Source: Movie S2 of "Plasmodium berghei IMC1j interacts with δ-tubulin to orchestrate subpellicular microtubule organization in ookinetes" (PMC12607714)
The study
The authors work on the rodent malaria parasite Plasmodium berghei. They study IMC1j, a protein of the alveolin (IMC1) family, which belongs to the network under the parasite's inner membrane complex. They compare wild-type parasites with a gene knockout (KO) and a C-terminal deletion (Del) at several life-cycle stages, including the ookinete, the motile stage that forms in the mosquito midgut.

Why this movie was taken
It is the KO film in a set of three (wild type, KO, Del) from the ookinete gliding assay. Ookinete culture, grown from infected mouse blood, was mixed with Matrigel on a sealed slide, rested 30 min and filmed at 19°C on a confocal microscope. Single greyscale panel; no fluorescent marker is shown or described for this assay. The methods give one frame every 20 s for 30 min, but the file has about 404 distinct frames and no printed clock, so its real timing is unsure. Scale bar 5 µm. Individual cells are not labelled.

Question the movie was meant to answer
Do ookinetes without IMC1j move, and if so how, how fast and how far?

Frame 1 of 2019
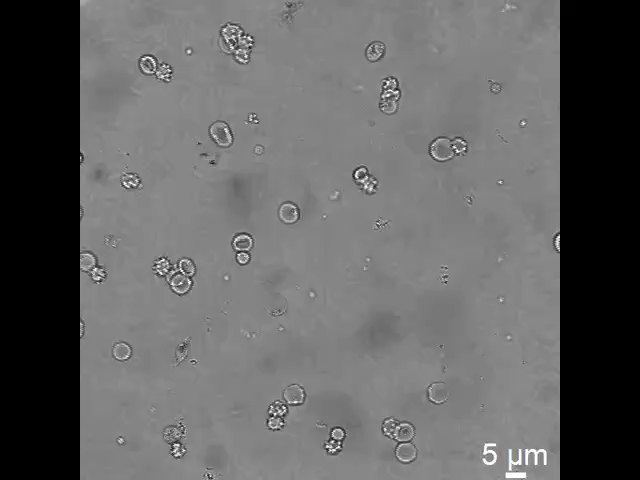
The motile cell here is the ookinete, which develops from the zygote and in the mosquito must glide out of the blood meal and through the midgut wall. It has no cilia and does not crawl by pseudopods. In apicomplexans generally, actin and myosin A, anchored to the inner membrane complex, pull surface adhesins such as CTRP rearward against the substrate, driving the cell forward apical end first, often along a helical path. Alveolins such as IMC1j line the inner face of that complex as a filament network giving shape and stiffness. Matrigel supplies something to grip, so the assay asks whether a cell lacking IMC1j can still turn motor force into travel.

The best ookinete candidate is the lone slender cell at lower left, tapered at both ends, about 8–9 µm long by the scale bar, with dark grains that are probably haemozoin inherited from the female gamete. If so, this parasite has elongated and polarised without IMC1j, though its midsection looks rather broad; one cell cannot establish a shape defect. The round cells, some crenated and clumped, are mostly blood cells carried over from the culture, useful as passive references for drift. One still cannot show motion, nor which tip leads.

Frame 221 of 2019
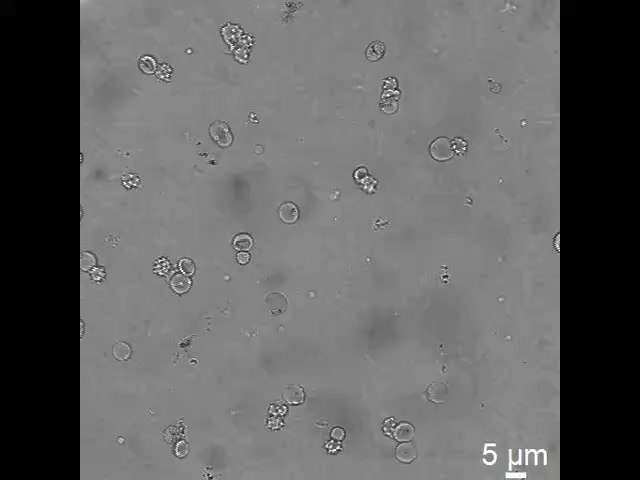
The knockout ookinete creeps forward, very slowly, with its upper, narrower end in front. Relative to the dark granule beside it and the nearby blood cells, which hold still, its probable haemozoin grains advance about 1 µm, the upper tip pushes ahead by a similar amount, and the few granules that mark its rear half shift the same way by somewhat less. Front, contents and rear moving together is what gliding requires, so weak motor force reaching the gel is the best reading; passive sliding in a soft pocket is possible but less likely.

The broad rear half loses its outline early in the interval. Because the rest of the cell keeps advancing, that half has more likely tilted out of the focal plane than collapsed. The interval spans about 44 distinct frames, roughly 3–15 min, so the pace is only about 0.1–0.3 µm/min; wild-type ookinetes in Matrigel average 7–10 µm/min in other work (PMC3402405, PMC4286792).

Near the bottom, a spiky red cell gives way to a smooth oval profile, probably by rounding or turning over, which is passive red-cell behaviour rather than parasite motility.

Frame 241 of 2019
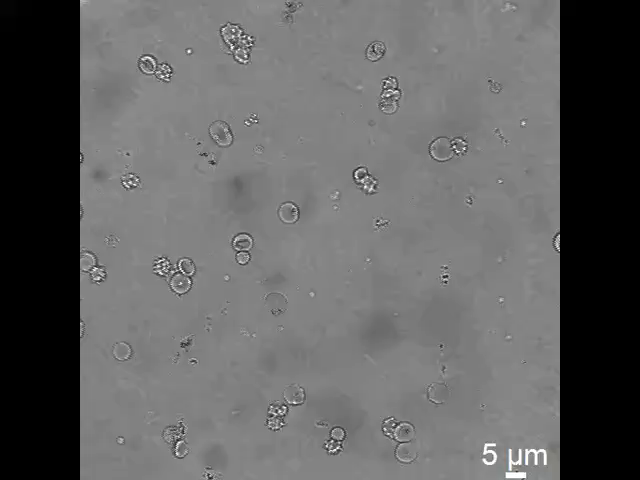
The knockout ookinete makes no advance large enough to see clearly over this short interval. Its dark grains, probably haemozoin, shift by only about 0.1 µm, which is what its earlier creep would add in about four distinct frames (20–80 s), so nothing shows that it has stopped. The faint granules of its rear half do not regain a cell outline, probably because that half still lies out of focus.

The clearest other movement is small jostling of loose granules and tiny clusters, without a consistent direction. This is probably thermal motion, while the larger blood cells stay held in place.

In other work, wild-type ookinetes glide at several micrometres per minute and would usually show travel even in so short a time. The real timing is unsure, so this interval alone adds only weak evidence about motility without IMC1j.

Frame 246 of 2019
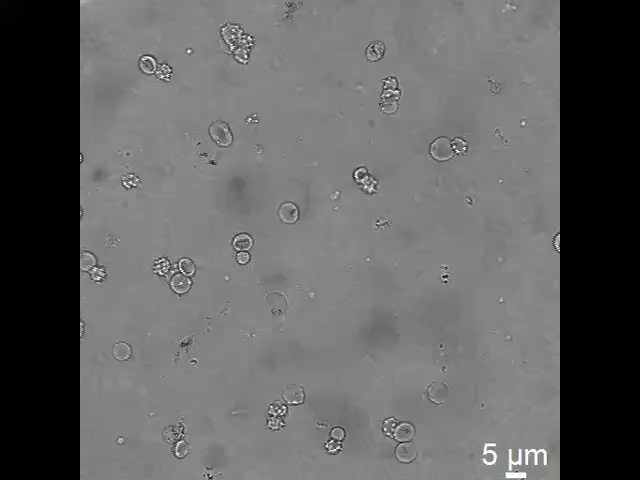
The knockout ookinete shows no measurable travel over this step. Its dark grains, probably haemozoin, keep their place relative to the blood cells around them, and the slight change in the outline of the cluster is too small to count as movement.

The pale, thin-walled round cell near the centre, with dark granules gathered at one edge, has a fainter, less complete outline, and a blood cell lower down looks more angular. The pale cell may be a red-cell ghost that has lost its haemoglobin, or a pigmented sexual stage such as an unfertilised female gamete; nothing here decides. Both changes are as small as focus or compression flicker, so they are not evidence of lysis or active shape change.

This step spans roughly one distinct frame, perhaps 5–20 s. At the creeping pace seen so far the parasite would move well under 0.1 µm in that time, so its stillness says nothing about whether parasites lacking IMC1j can move.

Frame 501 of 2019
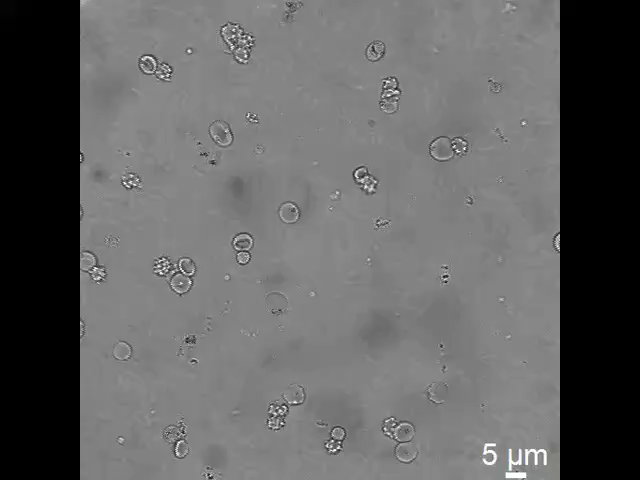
The knockout ookinete keeps creeping forward and begins to turn. Its probable haemozoin grains advance about 1.5 µm and its rear granules follow by nearly 2 µm, while the dark granule beside it and the blood cells hold still. A thin, curved line ahead of the grains bends away from the cell's original axis, so the front is probably steering into a new direction and the body behind it is taking up a shallow arc.

The slender outline sharpens early in the interval and then fades as the grains draw into a compact cluster. A cell that rolls or tilts as it advances would do this, as ookinetes following a helical path do in other work. Passive rocking would not carry the grains and the rear the same way for so long.

This stretch covers roughly 50 distinct frames, about 4–17 min, so the pace is only 0.1–0.4 µm/min. A typical wild-type ookinete would cover tens of micrometres in that time. One cell without IMC1j therefore moves, but very slowly.

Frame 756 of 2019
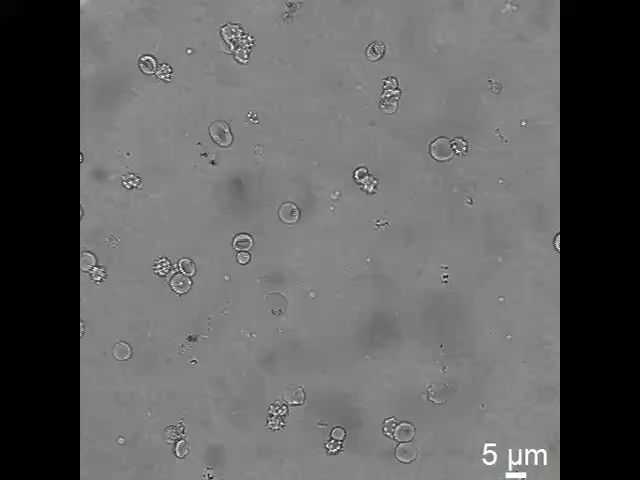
The knockout ookinete continues its slow advance around the turn. Its probable haemozoin grains move on by about 0.7 µm and the rear follows by about 0.9 µm, while a thin, narrow front end becomes visible ahead of the grains and pushes forward by a similar amount through the later part of the interval. The front now points well away from the cell's original axis, so the body lies along a curve, as it would if each part followed the path taken by the tip.

The rear outline returns through the middle of the interval and then fades, probably as that part tilts in and out of focus while neighbouring blood cells stay sharp. Over about 51 distinct frames, roughly 4–17 min, the pace is below 0.2 µm/min, slower than before, so motor force either grips the gel poorly or acts only now and then.

The small granular cluster beside the oval red cell tumbles in place, probably thermally. Unlike the parasite it makes no directed progress, which argues against passive jostling as the cause of the parasite's travel.

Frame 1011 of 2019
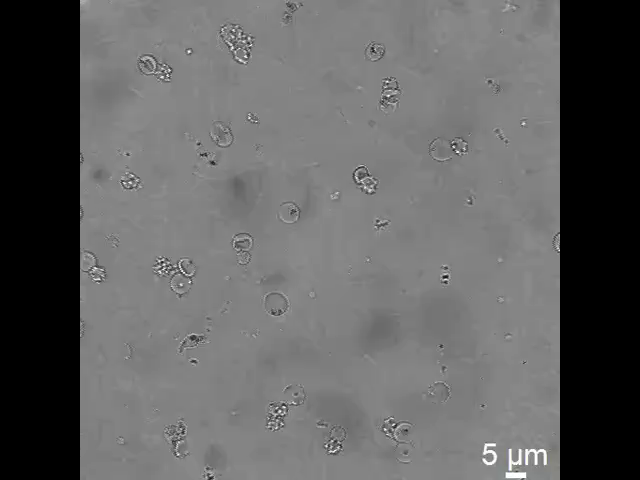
The knockout ookinete still creeps forward, and its whole curved body comes into view. The tapered crescent outline returns gradually, the probable haemozoin grains advance about 0.5–0.7 µm, the front tip nearly 1 µm, and the rear about 0.4 µm. The tip begins to dip toward the inside of the curve, so the parasite is still steering around its turn. It has kept an elongated, polarised form without IMC1j.

The sharper outline itself needs no motor activity. As the parasite sharpens, the pale round cell with edge granules regains a complete rim, while many red cells across the field thin out and one beside the parasite fades to a faint crescent. Such opposite changes together fit a slow focus shift through cells held at different depths in the gel. Haemolysis of that one red cell is possible but would not explain the rest. A focus shift would not move the parasite's grains and tip along the same arc as before.

The interval covers about 51 distinct frames, roughly 4–17 min, so this knockout cell is moving at no more than about 0.2 µm/min.

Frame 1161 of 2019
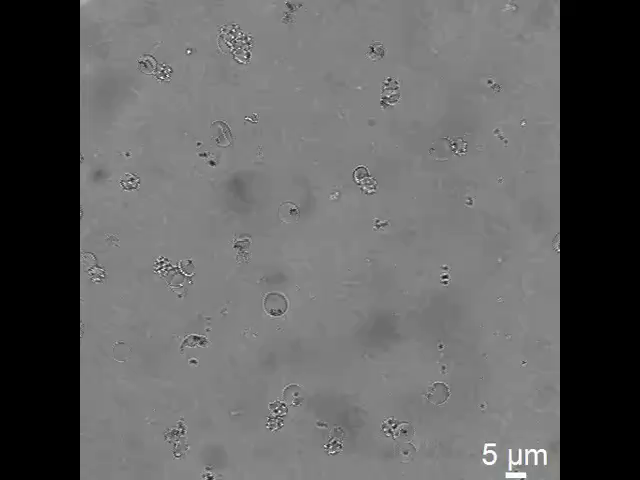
The knockout ookinete arches more strongly as it rounds its turn. Its probable haemozoin grains slide about 1 µm toward the leading end and the front advances by a little under 1 µm, while the rear tip barely moves. The body is therefore being drawn into a tighter bow between an advancing front and a rear that still holds its place, which suggests that the cortex bends readily; wild-type ookinetes also bend in other work, so this need not come from losing IMC1j. Some of the extra curvature could be a different optical section through the cell.

Over about 30 distinct frames, roughly 2–10 min, the pace is about 0.1–0.4 µm/min, somewhat quicker than before but still far below typical wild-type speeds.

The faint crescent beside the parasite gradually completes into a thin, round rim, so that red cell's membrane has not disintegrated. Meanwhile, several red cells elsewhere lose their rims without leaving their places, which supports the slow focus shift through cells at different depths.

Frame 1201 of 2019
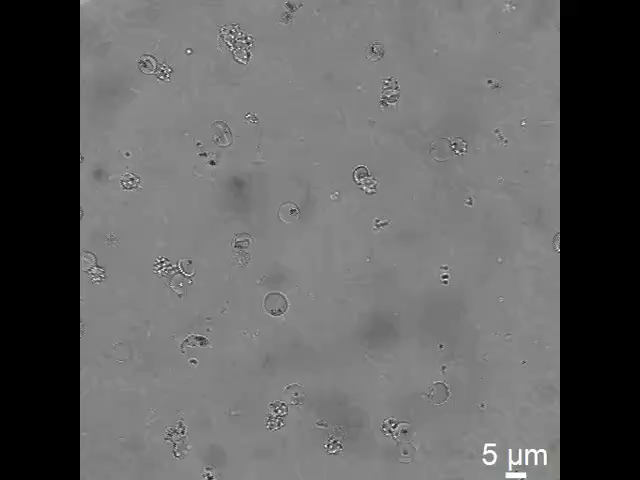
The knockout ookinete speeds up. Its probable haemozoin grains advance about 0.5 µm and its front nearly 0.8 µm in only about eight distinct frames, roughly 35 s to under 3 min, while the rear tip stays put. That is about 0.2–0.9 µm/min for the grains, several times the earlier creep. The front leading while the rear holds fits traction generated toward the apical end, with adhesion at the rear not yet released.

The red cells again show mixed changes. Above the parasite, an indistinct pair gradually resolves into a rounded cell crossed by a bar-like feature, with a granular cell beneath. The bar is probably a membrane fold, though an inclusion is possible. The oval red cell's rim also becomes more complete, while the thin round rim beside the parasite fades again. Such opposite changes without displacement favour continuing focus drift over red cells swelling or lysing.

The small granular cluster beside the oval cell keeps reorienting in place, probably by thermal motion, with no net travel.

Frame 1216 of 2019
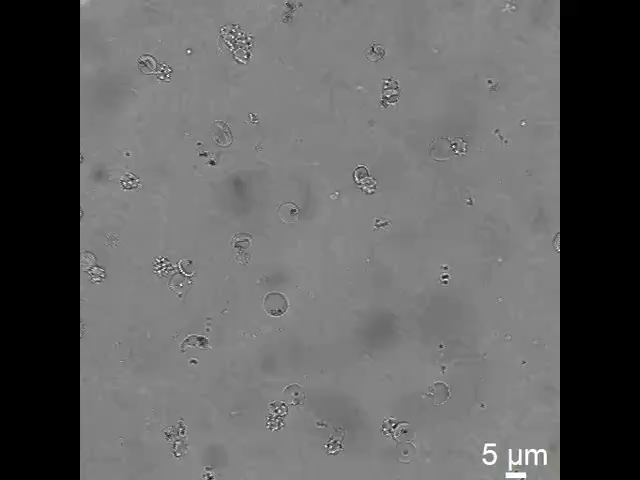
The knockout ookinete keeps edging forward. Its probable haemozoin grains move on by about 0.2 µm, and its narrow tip now projects a little beyond them toward the inside of the arch, while the rear stays in place. This step covers only about three distinct frames, perhaps 15–60 s, so the pace matches that of the interval before, well under 1 µm/min.

The clearest activity elsewhere is again in the small granular cluster beside the oval red cell, which turns from a broad to a narrow profile and shifts by well under 1 µm. In water, a particle this small would tumble thermally within tens of seconds, so the cluster probably sits in a fluid pocket rather than being gripped by the gel. If the Matrigel is that uneven, a parasite's local surroundings could also decide whether its adhesins find anything to pull against, and so how fast it glides from one stretch to the next. That remains a guess.

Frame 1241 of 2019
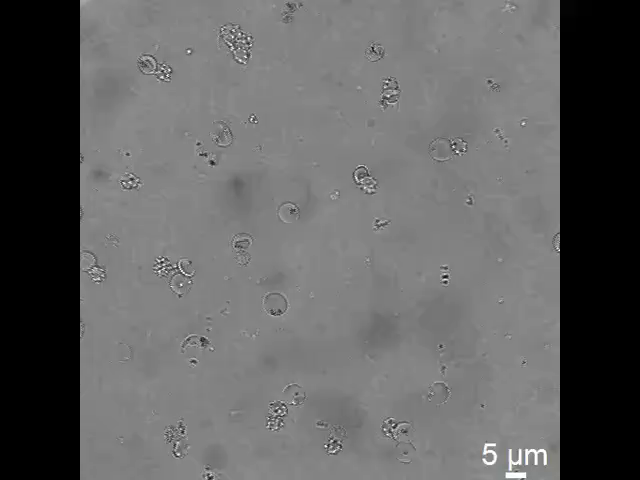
The knockout ookinete advances clearly around the bend. Its probable haemozoin grains move about 0.5 µm and its pointed tip about 0.8 µm, now heading back toward the side from which the cell came, while the rear tip holds its place. The body is stretched along the arch between them. With only about five distinct frames, perhaps 25–100 s, the grains are moving at roughly 0.3–1.5 µm/min, quicker than the creep seen for most of the film so far.

The inner, concave edge gradually fades while the outer arc persists, so the solid-looking body now resembles a thin curved band. The grains passing forward out of that part may thin its contrast, but nearby the thin round rim beside the parasite partly returns and several red cells gain more complete outlines, so continuing focus drift probably contributes too. Neither change suggests that the cell is losing its contents.

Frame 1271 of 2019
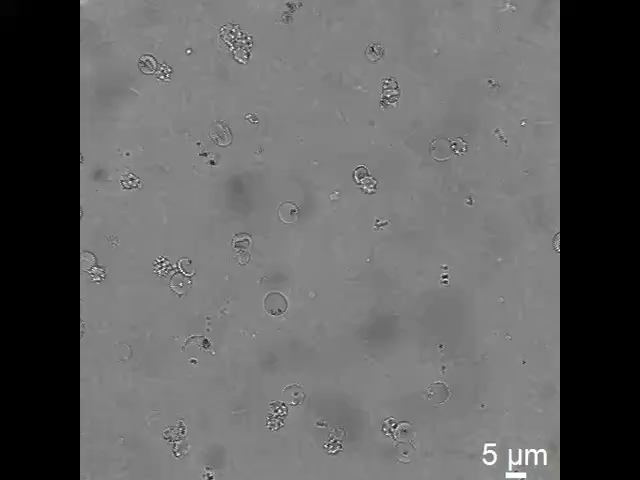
The knockout ookinete pushes its front end forward by more than 1 µm, the largest short-step advance so far. Its probable haemozoin grains follow by about 0.7 µm and draw into a more compact cluster behind the narrow tip, while the rear, ending in a small dark knob, only begins to shift. Over about six distinct frames, perhaps 30 s to 2 min, the grains move at about 0.3–1.5 µm/min. The tip moving first and the rear lagging fits traction at the front pulling against a rear end that adheres or is held by the gel.

The part of the arch left behind thins to a faint line as the pigment and most of the cell's bulk pass forward, though focus drift may help. The dark granules in the pale round cell stay at its edge.

The small granular cluster beside the oval red cell turns broadside again, and a granular clump near the bottom becomes blunter on one side. Both look passive.

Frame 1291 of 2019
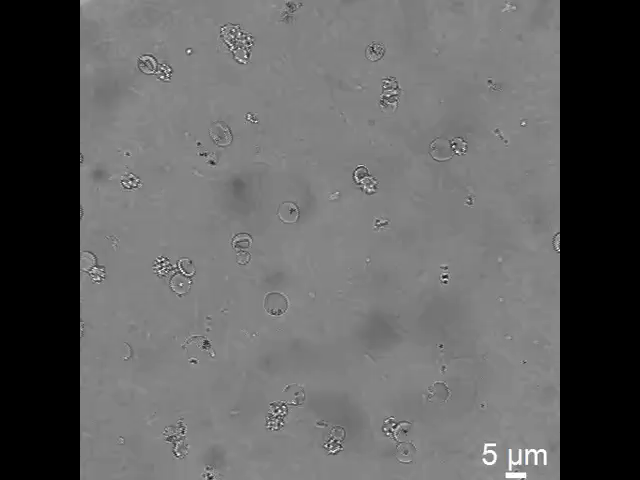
The knockout ookinete goes on advancing and its rear now follows. The tip and the probable haemozoin grains each move about 0.3–0.5 µm, and the small dark knob at the rear end moves forward by a similar distance or slightly more, so the trailing end is giving up its hold after the front has pulled ahead. The arch between them thins to a beaded line as the bulk of the cell passes round the bend. Only about four distinct frames, perhaps 20–80 s, pass here, so this is still quick by this cell's own standard.

Focus drift remains the best explanation for the red cells. The oval cell and the small cell beneath the bar-marked one gain cleaner rims. In the touching pair near the bottom, one rim fills in as its neighbour opens to a crescent, with neither cell moving. Opposite changes in adjacent cells argue against shared swelling or lysis.

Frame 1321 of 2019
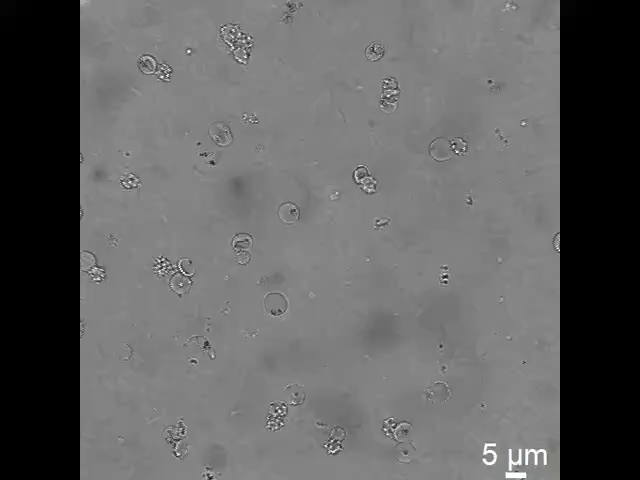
The knockout ookinete draws its body around the bend. Its tip advances about 0.5 µm and becomes a blunt, finger-like front, the probable haemozoin grains follow by 0.2–0.3 µm, and the dark knob at the rear moves forward by nearly as much. Front, pigment and rear all shift along one curved path, which is strong evidence for a single polarised cell gliding rather than separate objects. About six distinct frames, perhaps 30 s to 2 min, pass here, and the pace of the grains has begun to fall.

The lower part of the thin rear arch fades while the front stays sharp, so the front and rear probably lie at slightly different depths, as on a helical path. Focus drift also contributes: in the touching pair near the bottom, the upper red cell's rim fills in while its neighbour's breaks up, reversing part of the earlier change, which swelling or lysis would not do.

The small granular cluster beside the oval red cell spreads out flat, probably by passive tumbling.

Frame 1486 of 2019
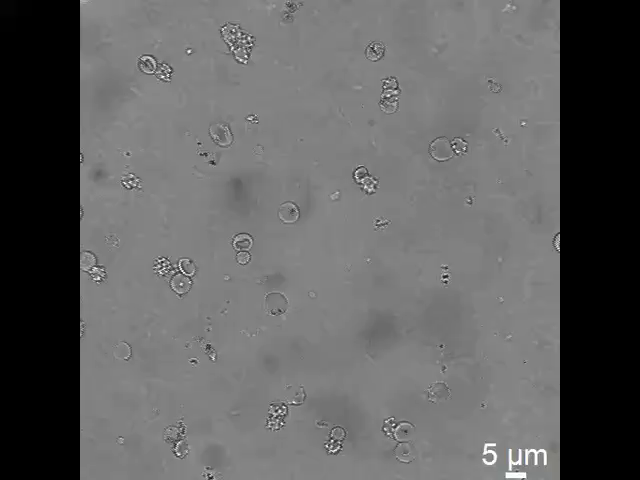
The knockout ookinete slows to a creep again and leaves a small piece of material behind it. Over about 33 distinct frames, roughly 2.5 to 11 min, the tip and the probable haemozoin grains each advance only about 0.8–1 µm, below 0.4 µm/min. The dark knob that had been moving forward at the rear end comes to rest early in the interval, while the thin arch joining it to the cell breaks up and fades, leaving a gap between knob and parasite. The knob is probably membrane or residue shed from the trailing end, though a passenger granule dragged along and then released would look the same. In other work, pieces of the rear of ookinetes lacking the related alveolin IMC1h were seen to detach in Matrigel (PMC3402405); one event here cannot tie this to IMC1j.

The front part, about 4 µm long with the grains at its base, now points back in roughly the direction from which the cell came, so the parasite has nearly completed a U-turn.

The thin round cell nearby regains most of its rim and the touching red cells near the bottom gain fuller outlines, while the pale round cell's rim weakens. This again fits focus drift through cells held at different depths.

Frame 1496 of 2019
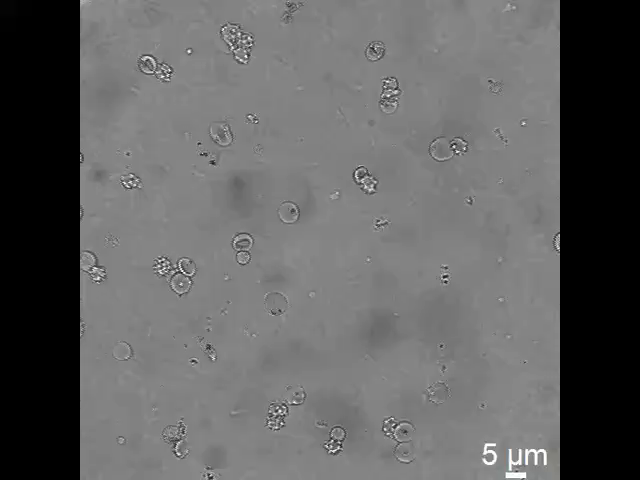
The knockout ookinete makes no advance that can be resolved in this short step. Its probable haemozoin grains move by about 0.1 µm at most and its tip stays in place beside the stationary blood cells, as expected if the slow creep of the preceding interval continues. The faint granules trailing behind it weaken further and the dark knob left behind stays put, so the rear of the cell is either still out of focus or has nearly cleared the bend.

Elsewhere, a slender granular streak beyond the large pale cell with a crenated neighbour also stays put. It is about 5 µm long with no clear cell outline, so it is more likely debris than a second ookinete. The thin round cell nearest the parasite gains a more complete rim, again as focus drift would produce.

Only about two distinct frames pass, perhaps 10–40 s, so this adds almost nothing about motility without IMC1j.

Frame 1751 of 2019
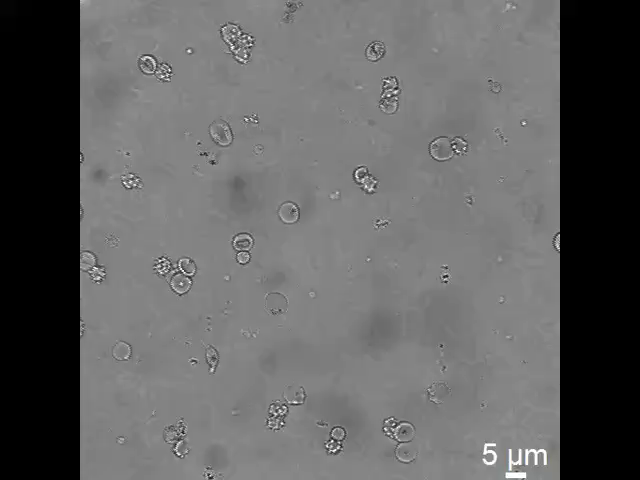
The knockout ookinete picks up pace, narrow end leading. The tip advances by about 3 µm and the probable haemozoin grains by 3–4 µm, while the dark granule beside the cell, the knob it left behind and nearby red cells stay put. The trailing end clears the bend and follows as the body swings its long axis to point straight along the new direction, completing the U-turn. Most of the advance comes in the middle and later part of the interval. Focus drift could reveal the outline but would not carry tip, pigment and rear forward together, so gliding is the best reading.

From midway a closed outline shows one polarised cell, about 7–8 µm long and 3 µm wide, with a broad rear body, a narrower front and a notch between them. Ookinetes lacking the alveolin IMC1h also show constrictions and shape changes while moving and glide more slowly (PMC3402405), but one cell cannot prove the same here.

About 51 distinct frames, roughly 4–17 min, imply about 0.2–1 µm/min, well under typical wild-type speeds.

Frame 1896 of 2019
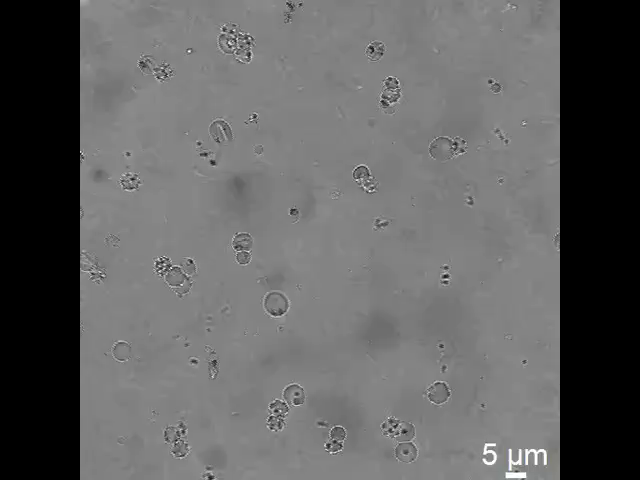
The knockout ookinete lengthens as it creeps, with its front pulling away from a rear that hardly follows. The tip advances about 1.5 µm and the probable haemozoin grains about 1.2 µm before the late focus jump, while a slender, blunt extension behind the broad body moves by well under 1 µm. The cell therefore stretches from about 8 to 9 µm. A distinct waist separates the broad body from a narrow, parallel-sided front, as if the cell were squeezing through a tight place in the gel; a ring of adhesion moving back along the surface would look similar. Traction at the front with a rear still held fits weak gliding better than passive sliding.

Between the last two sampled frames, nearly every cell changes appearance without travelling. The pale round cell gains a strong rim, while the one farther up shrinks to a small remnant, so this is refocusing, not lysis. The parasite's paler outline, its less obvious waist and the apparent grain shift cannot be read as motility or relaxation there. The pale round cell, with dark granules at its edge, could be a pigmented round sexual stage or a red-cell ghost.

About 29 distinct frames, perhaps 2–10 min, imply roughly 0.1–0.7 µm/min for this knockout cell, well below typical wild-type speeds elsewhere.

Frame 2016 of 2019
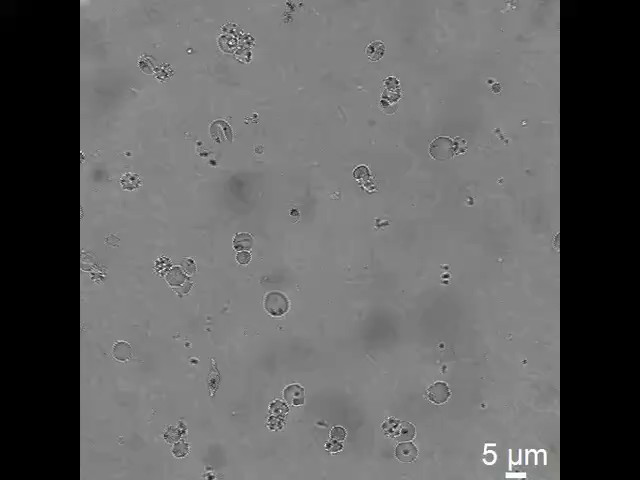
The knockout ookinete travels as a whole cell, with the same pointed end leading. Relative to the stationary dark granules and red cells, the tip and the probable haemozoin grains advance 4–5 µm and the trailing end about 3 µm. The cell barely moves at first, then makes most of its advance in a short burst through the middle of the interval: about 3 µm in some ten distinct frames, the fastest stretch of the film. The rear extension is drawn in as the front pulls ahead and catches up during the burst, then the cell slows again. A rear attachment that builds tension and then releases would give this pattern, as would gel that resists and then gives way. Passive drift or focus change would hardly carry one cell this way, so bursts of gliding on a slow creep are the best reading.

The body sharpens into a spindle about 9–10 µm long, with a broad middle and a thin tail, favouring an ookinete.

About 24 distinct frames, perhaps 2–8 min, imply a mean of roughly 0.5–2.5 µm/min, and about 1–4 µm/min within the burst. This cell can move without IMC1j, mostly slowly, but uncertain timing and one cell cannot establish a defect.

